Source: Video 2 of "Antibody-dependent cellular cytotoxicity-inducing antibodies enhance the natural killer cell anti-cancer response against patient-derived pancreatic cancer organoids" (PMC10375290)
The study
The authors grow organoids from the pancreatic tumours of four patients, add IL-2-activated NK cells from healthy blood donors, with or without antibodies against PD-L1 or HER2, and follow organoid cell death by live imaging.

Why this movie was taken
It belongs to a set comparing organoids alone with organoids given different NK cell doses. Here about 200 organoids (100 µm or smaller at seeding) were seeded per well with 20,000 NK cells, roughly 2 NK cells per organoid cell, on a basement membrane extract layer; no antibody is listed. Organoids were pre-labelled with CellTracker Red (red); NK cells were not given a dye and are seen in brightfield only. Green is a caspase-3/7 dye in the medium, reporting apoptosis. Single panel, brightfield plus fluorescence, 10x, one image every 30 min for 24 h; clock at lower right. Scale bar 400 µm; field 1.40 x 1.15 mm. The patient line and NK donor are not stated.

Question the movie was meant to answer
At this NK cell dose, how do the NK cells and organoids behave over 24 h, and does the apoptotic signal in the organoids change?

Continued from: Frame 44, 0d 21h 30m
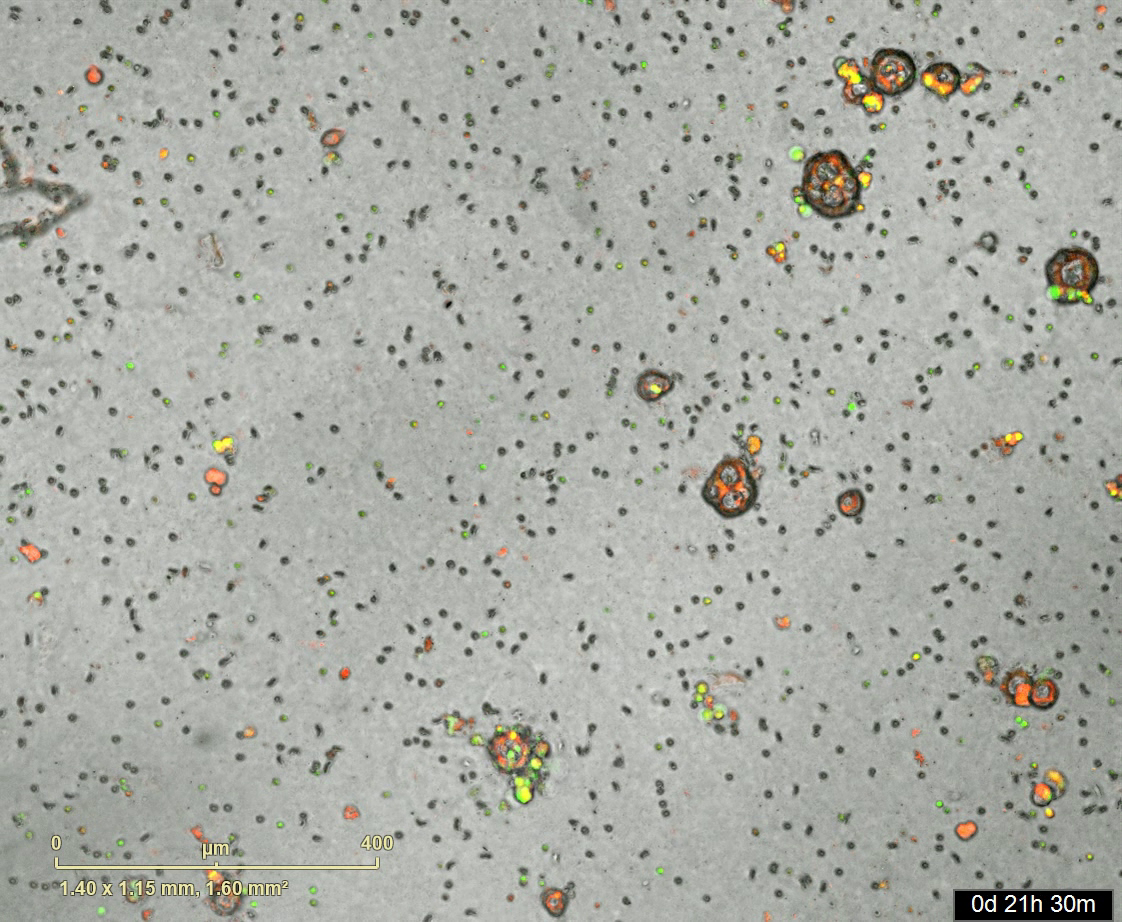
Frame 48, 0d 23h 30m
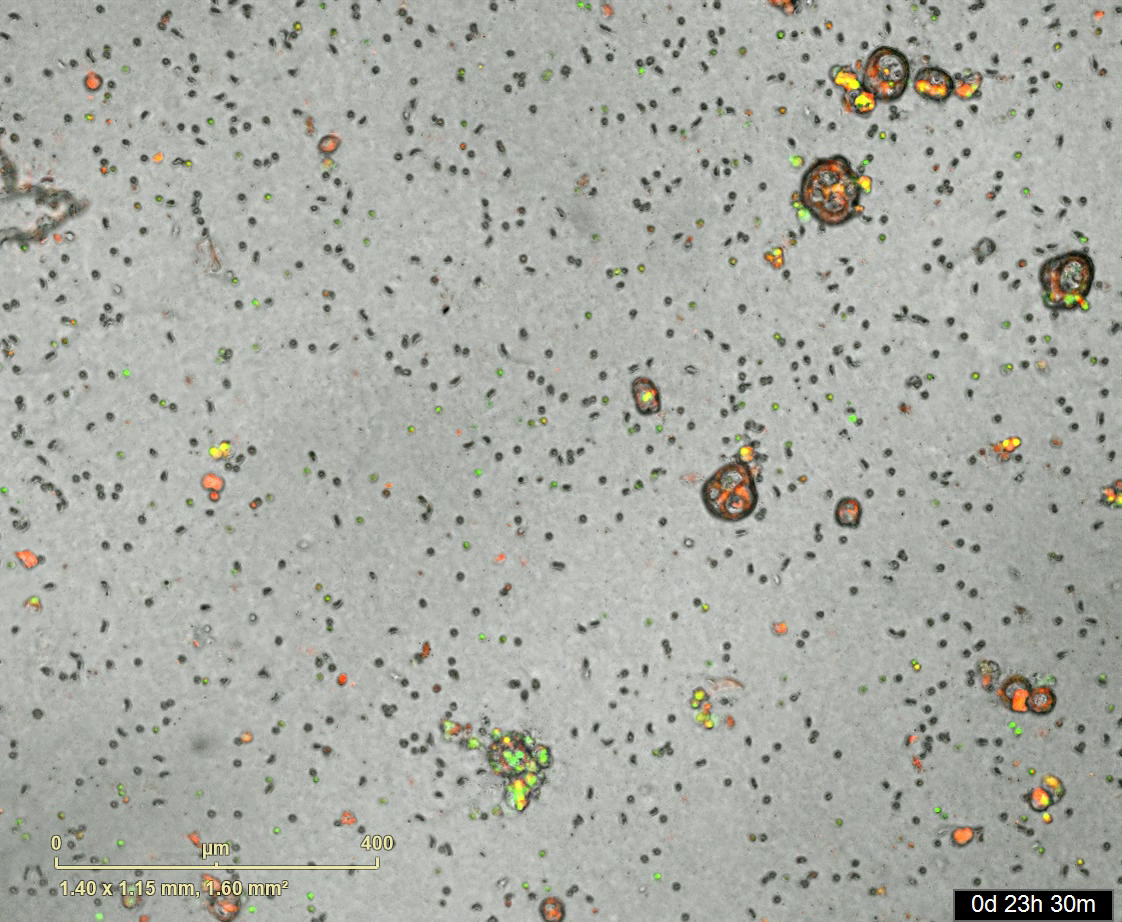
Dying cells keep accumulating in and around the large lower organoid. Several caspase-3/7-positive bodies crowd its central space, others enlarge along its side and beneath it, and the CellTracker Red ring, still visible at 23 h, is partly obscured by 23 h 30 min. The wall is probably losing cells faster than it can close the gaps, but bodies lying over the ring could hide surviving epithelium. NK killing and stress after its earlier rupture both remain possible.

The round tumour cell above the larger mid-field organoid shrinks as its caspase signal becomes brighter and more focal, with several NK-sized cells pressed against it. It has gained signal gradually through about ten hours of repeated contacts, and the organoid only now comes to lie against it. This is the best local case for NK killing here. That organoid itself rounds up with only faint caspase points in one lumen.

The small mid-field organoid shows labelled wall elongated around its compact caspase spot. At the field's edge, the brightest rim body fades by the end, perhaps through rupture or detachment, while the wall keeps its lumen.

More than half of NK cells now move over 6 µm in 30 min, twice the share of the first hours, and about a quarter are elongated. They remain dispersed, so greater motility has not become broad recruitment.

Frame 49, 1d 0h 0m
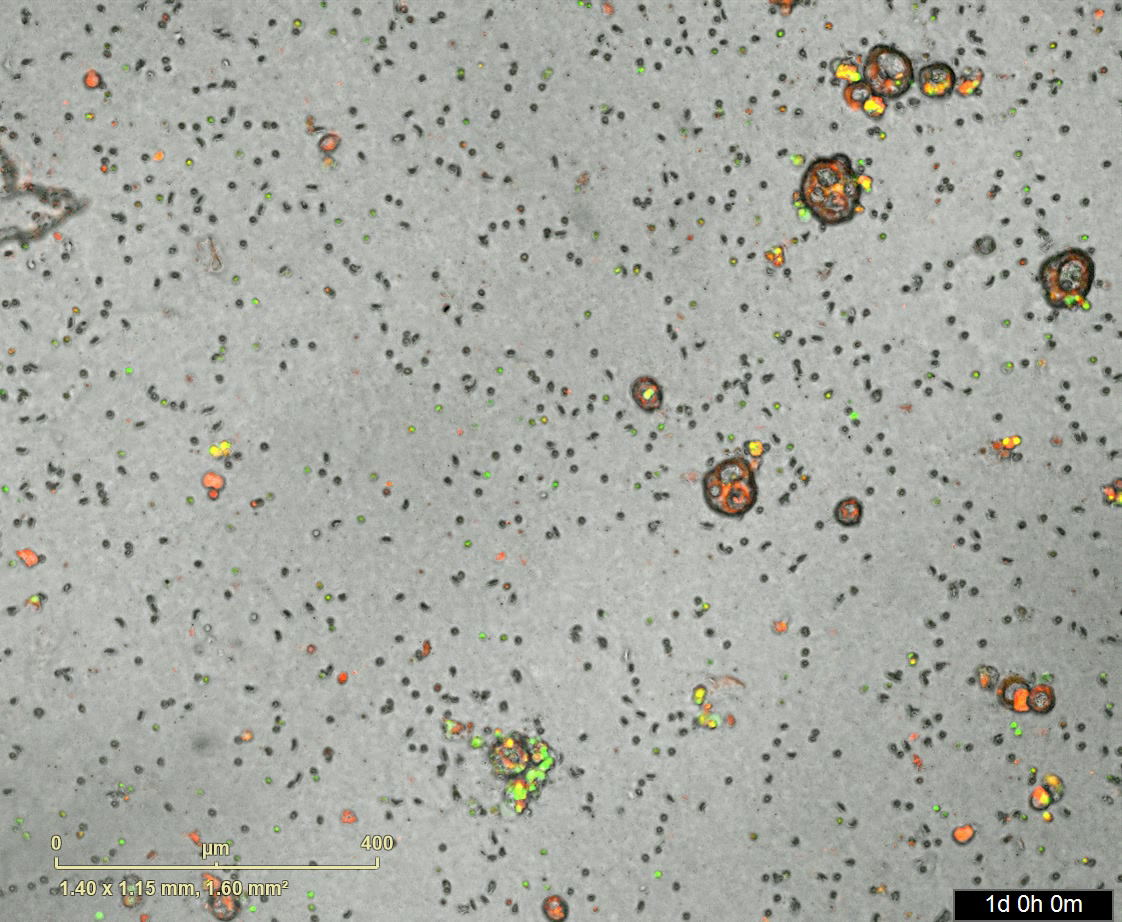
The large lower organoid clears its centre in the final half hour: the caspase-3/7-positive bodies that filled its central space are gone, a CellTracker Red-labelled rim shows around it, and a bright cluster of positive bodies lies against one side and beneath. Dying cells may have been expelled through a gap in the weakened wall, although rotation of the whole organoid could move them aside as well. Either way, a living remnant persists among dead cells.

In the upper pair, the right member keeps an open lumen above a wall still carrying several caspase-positive patches, so its injury is lasting but has not closed the ring. Below its partner, a positive body still sits beside a labelled lobe. The small mid-field organoid rounds up around its retained caspase spot, and the larger one keeps its lumens without clear activation of its wall, while the shrunken tumour cell above it stays positive with NK-sized cells attached.

The movie ends with patchy apoptosis rather than general organoid loss. Caspase-positive area in tumour structures has about doubled since 0 h but hardly grown since 18 h. NK cells remain mostly dispersed and coexist with intact large epithelia at this dose; their share of the death remains unresolved.

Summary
Tumour epithelial organoids and IL-2-activated NK cells share a matrix layer. NK cells can kill on contact by granule release or death receptors, both able to activate caspase-3/7. At 0 h the organoids' epithelium is largely caspase-negative; positive NK-sized cells and debris set the baseline. NK cells make local contacts and become more motile: about a quarter move more than 6 µm in 30 min early, over half by 24 h. They still do not converge.

From 3-5 h, apoptosis appears in small tumour clumps, attached lobes and the wall of a small mid-field organoid, whose positive body lies in the lumen from 3 h 30 min. The large lower organoid loses its ring at 11 h 30 min, half an hour after a caspase-positive body appears against it. It shows a ring again by 17 h 30 min, then sheds dying cells and ends as a remnant among them. A lone tumour cell gains caspase signal from 13 h under repeated NK contact. Other large organoids keep their lumens, with positive bodies mainly at margins, some of them probably dying NK cells. The outcome is patchy death, with most large walls surviving.

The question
This movie answers the question partly. It shows the behaviour: NK cells touch several organoids without broad convergence, and most large organoids keep lumens through 24 h. Caspase-3/7 signal does rise, mostly between 9 and 18 h. The positive share of tumour-structure area goes from about 3.5% to 7%, against 3.7% to 5.3% in the movie without NK cells and 4% to 10% at the higher dose. That order fits a dose-dependent NK effect, but it rests on one field each, with different organoids, and attached dying NK cells are counted too. Small-clump death and positive rim bodies also occur without NK cells. Single lethal contacts are not resolved at 30 min intervals, so the NK share of the death cannot be fixed here.

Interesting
1. The lone tumour cell above the larger mid-field organoid is touched repeatedly by NK-sized cells from 9 h 30 min, then gains caspase signal over about ten hours. In cytotoxic T cells, serial sublethal hits add up to kill solid-tumour targets (PMC8410835); NK cells may do the same here, or one contact may start slow death. Confidence is moderate for contact before signal, low for mechanism. Image every 1-2 min with labelled NK cells and a membrane-damage reporter, and compare perforin-deficient NK cells.

2. The large lower organoid seems to re-form a ring after collapse, then fills with dying cells and clears them. This could be epithelial resealing followed by renewed shedding, although rotation could mimic it. Confidence is low to moderate. Confocal stacks every few minutes with membrane and actin reporters, plus a dextran leak test, would decide.

3. Caspase-positive bodies collect at rims or inside lumens while neighbouring wall survives. Epithelia elsewhere extrude dying cells, and tumours lacking the S1P2 receptor do this abnormally, shifting extrusion basally (PMC4337653). Some rim bodies here are probably NK cells that died after attaching. Confidence is moderate for location, low for extrusion. Label NK cells separately, stain for EpCAM and cleaved caspase-3, and inhibit ROCK.

